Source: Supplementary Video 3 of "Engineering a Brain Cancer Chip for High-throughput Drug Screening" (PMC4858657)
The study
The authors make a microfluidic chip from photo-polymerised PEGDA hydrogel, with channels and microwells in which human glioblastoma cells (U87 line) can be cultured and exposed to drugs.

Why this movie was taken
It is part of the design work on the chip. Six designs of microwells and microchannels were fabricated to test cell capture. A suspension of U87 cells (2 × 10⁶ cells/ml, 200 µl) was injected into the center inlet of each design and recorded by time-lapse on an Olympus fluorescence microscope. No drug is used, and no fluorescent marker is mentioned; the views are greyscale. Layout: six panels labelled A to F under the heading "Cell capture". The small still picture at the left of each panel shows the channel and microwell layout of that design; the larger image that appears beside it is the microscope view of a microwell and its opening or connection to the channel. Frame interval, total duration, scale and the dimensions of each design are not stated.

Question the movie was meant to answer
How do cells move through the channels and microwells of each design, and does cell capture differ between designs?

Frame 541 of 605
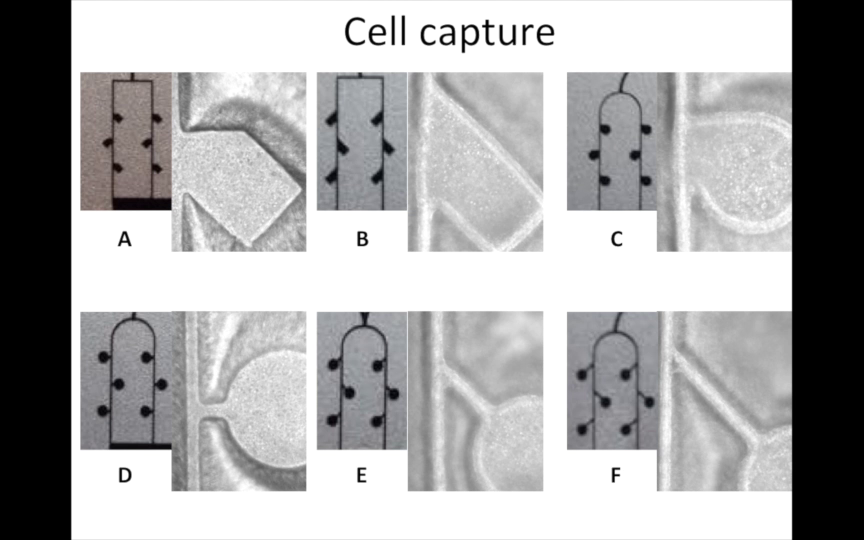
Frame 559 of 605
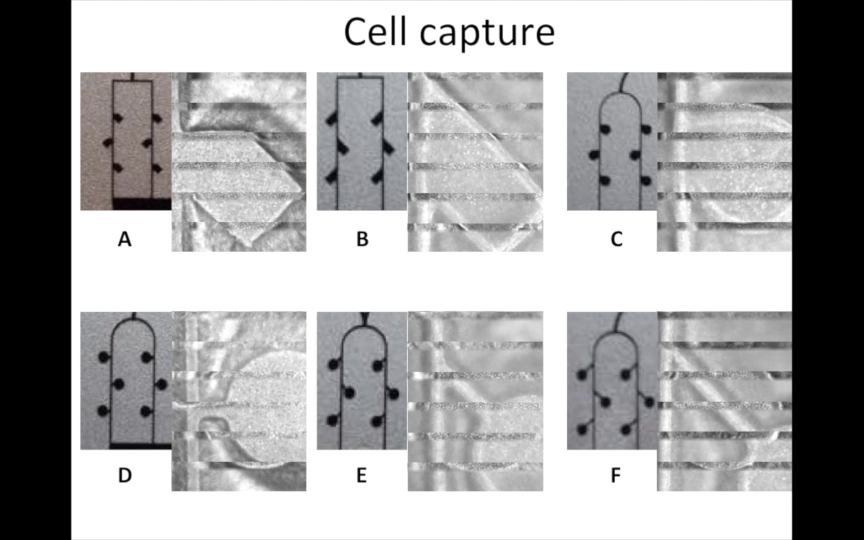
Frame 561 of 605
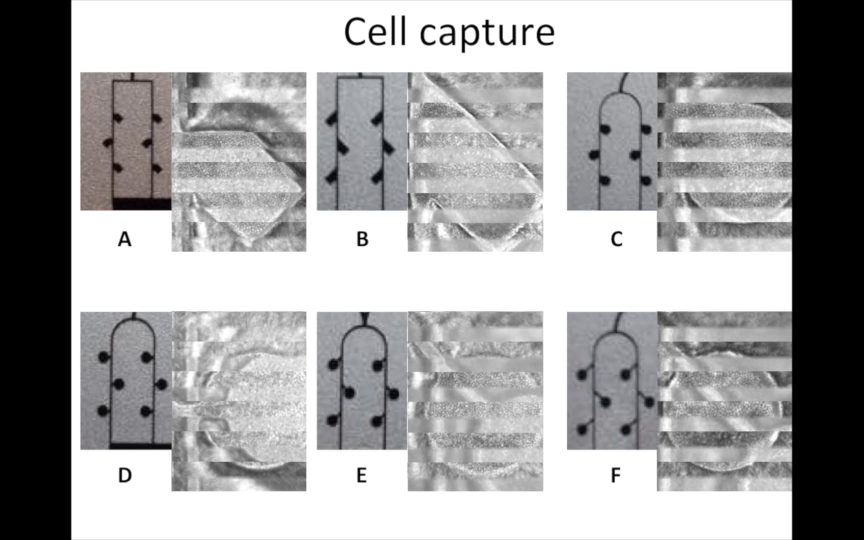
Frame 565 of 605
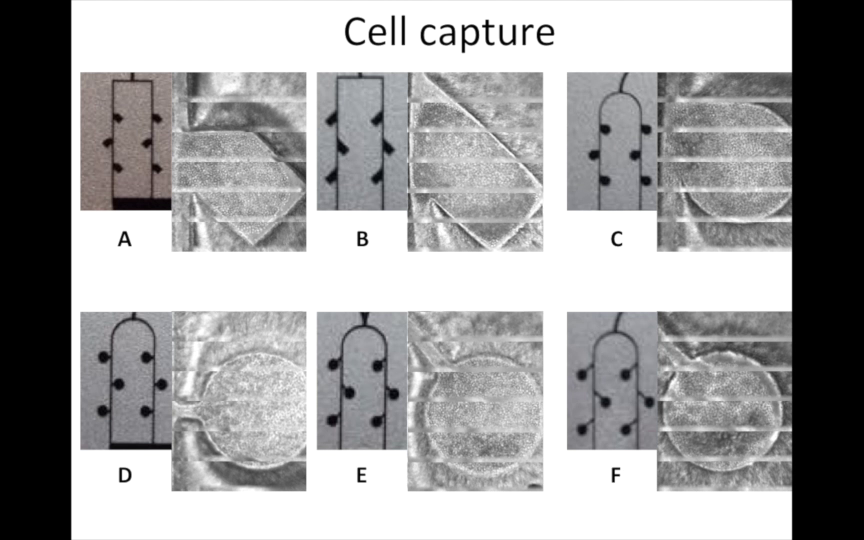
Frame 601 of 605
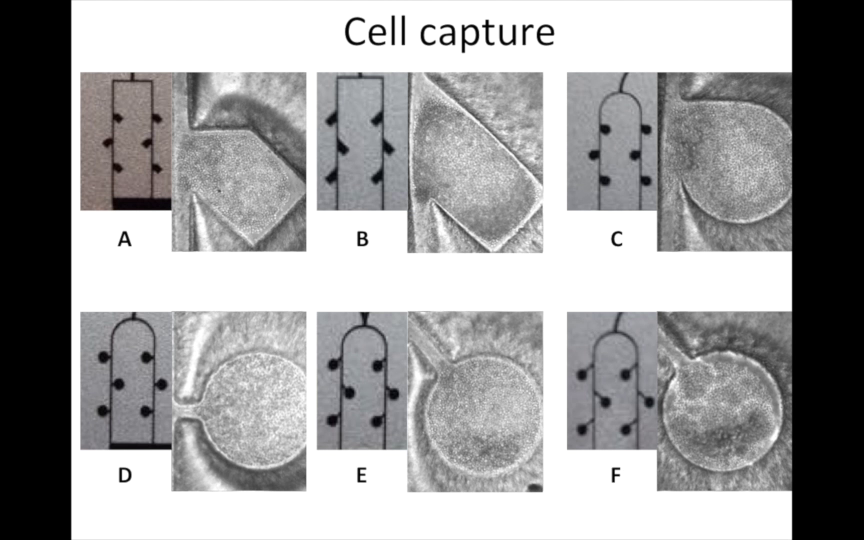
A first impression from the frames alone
Bright bands cross F's well and divide fine grain from a dark, coarse zone. Frames: once the replacement view is complete, F's well is not evenly covered. Curved, partly joined bright bands run across it, mostly on the half nearer the neck, with a darker, coarser area on the opposite lower side. No other well shows such bands. Notes record a smooth strip between the grain and part of the wall. Inference: cells may have been packed into ridges by a weak jet or eddies from the long neck, joined into strands or a sheet that later pulled or folded, or been rearranged by a trapped bubble or meniscus. A wrinkled gel film on the floor is the main non-cellular alternative. The elapsed time before this view is unknown, so early cell-cell cohesion cannot be excluded, but the movie does not demonstrate it.

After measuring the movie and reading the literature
Tumour cells settled in uneven ridges, one well
In the single closing picture of one chip design (1 of 6 wells), the grainy layer that is probably captured brain-tumour cells is gathered into a few brighter ridges and stands off part of the wall, perhaps because the cells were left unevenly spread when they were loaded; the cause was not tested.

What caused the bands cannot be tested here: there is no cell-free F well in this imaging mode, no depth stack, no time stamp and no second F movie. The only independent F-like well at the same cell concentration, Fig. 4a(v), is evenly grained. The finding is one well, 1 of 6, in one still picture: frames 573 to 597 barely change.

Within that limit the bands are there. In non-overlapping tiles, band-scale contrast relative to fine grain exceeds 0.75 in 6 of 8 tiles of F and in 0 of 38 tiles of A-E, and F is highest at all four scales tried. The F panel is not simply stretched, since its surrounding gel has a similar ratio to that in C and E. The bands carry the same grain as the rest of the layer. Just inside the wall, texture drops below 6 in 3 of 24 sectors of F, at the top and upper right, and in none of 24 in E.

Several measurements went the other way. A shuffle test gives similar excess in all six wells, and the largest bright patch is in E, not F. Bare gel has stronger texture at this scale than F's well, so overlying gel could produce such bands. The left-hand smooth strip was not confirmed. The dark lower zone is not part of an F-only pattern: E has one in nearly the same place.

The plainest biology is a crowded layer of rounded tumour cells that do not stick to the gel and were left uneven by loading or handling, about 55%. That the grain is cells and that brighter means more or higher cells is inference. The paper says extra cells were flushed out with medium twice, but not whether that came before this picture. An optical or gel cause, about 20%, is the main rival. Early cohesion, with a raft drawing off the wall, would be more interesting, but the paper dates aggregation at 1-2 days and its own 30-minute image at lower density has a central patch with an empty rim.

All six figures and the supplement were looked at; none describes or shows the bands, and Fig. S3 uses only the early views. The nearest known paper I opened, PMC6237340, reports uneven seeding from fluid motion in open culture wells. What is left as new is a ridge-like version in one dead-end gel well. This is minor. Timed depth stacks of loaded and empty F wells, then a gentle flow pulse, would settle it.

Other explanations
1. Optical or gel cause (floor film, gel texture above or below the cells, wall or phase halo); about 20%. For: gel ratio 1.28-1.58 exceeds F's well; very bright rim patches at right and lower right of F; no cell-free control. Against: bands carry grain like the rest of the layer, and five other wells surrounded by gel do not show them.
2. Early cohesion: a raft that drew off the wall and folded; about 12%. For: grain-free strip with a clean edge. Against: motion cannot be seen in a still; the paper dates aggregation at 1-2 days; its 30-min image at 0.5 x 10^6 cells/ml already has a central patch with an empty rim.
3. Bubble or meniscus; about 8%. For: ring-like objects resembling bubbles in the FITC movies, a dark round object outside E's well. Against: none seen in F.
4. Compression, transition or display artefact; about 5%. Against: pattern persists after the transition, five panels treated alike lack it, and F's surrounding gel is not more contrasty than C's.

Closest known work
Nearest: PMC6237340 (opened, passages): suspension flow and dish movement before cells settle give regions of high and low density. Same: uneven cell layer by fluid motion, if that is the cause here. Differs, and all that is left as new: ridge-like bands in one dead-end hydrogel well (1 of 6), not centre or edge clustering in open wells.
PMC8983150 (opened, passages): same group's later paper; dead-end wells rely on initial momentum to seed cells. No pattern inside a well in the passages read.
PMC6194126 (opened, passages): related chip imaged 0, 5, 24, 120 h after seeding; its figure was not viewed.
PMC6361217 (opened, passages): phases of spheroid formation in other cell lines; bears only on the cohesion rival.

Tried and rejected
Block-shuffle null and largest-component size: neither singles out F. Two earlier versions of that script returned no numbers. First discs overlapped, so redone with non-overlapping tiles and four scales. Display stretch tested with surrounding gel and not supported, but the gel's own texture came out stronger than the bands. Left-hand smooth strip: not confirmed by measurement. Time course: impossible, one still, and the earlier F view shows only a corner of the well. Long neck as cause: not supported, Fig. 4a(v) is even. Searches for jet or eddy patterns in dead-end wells found no direct match.

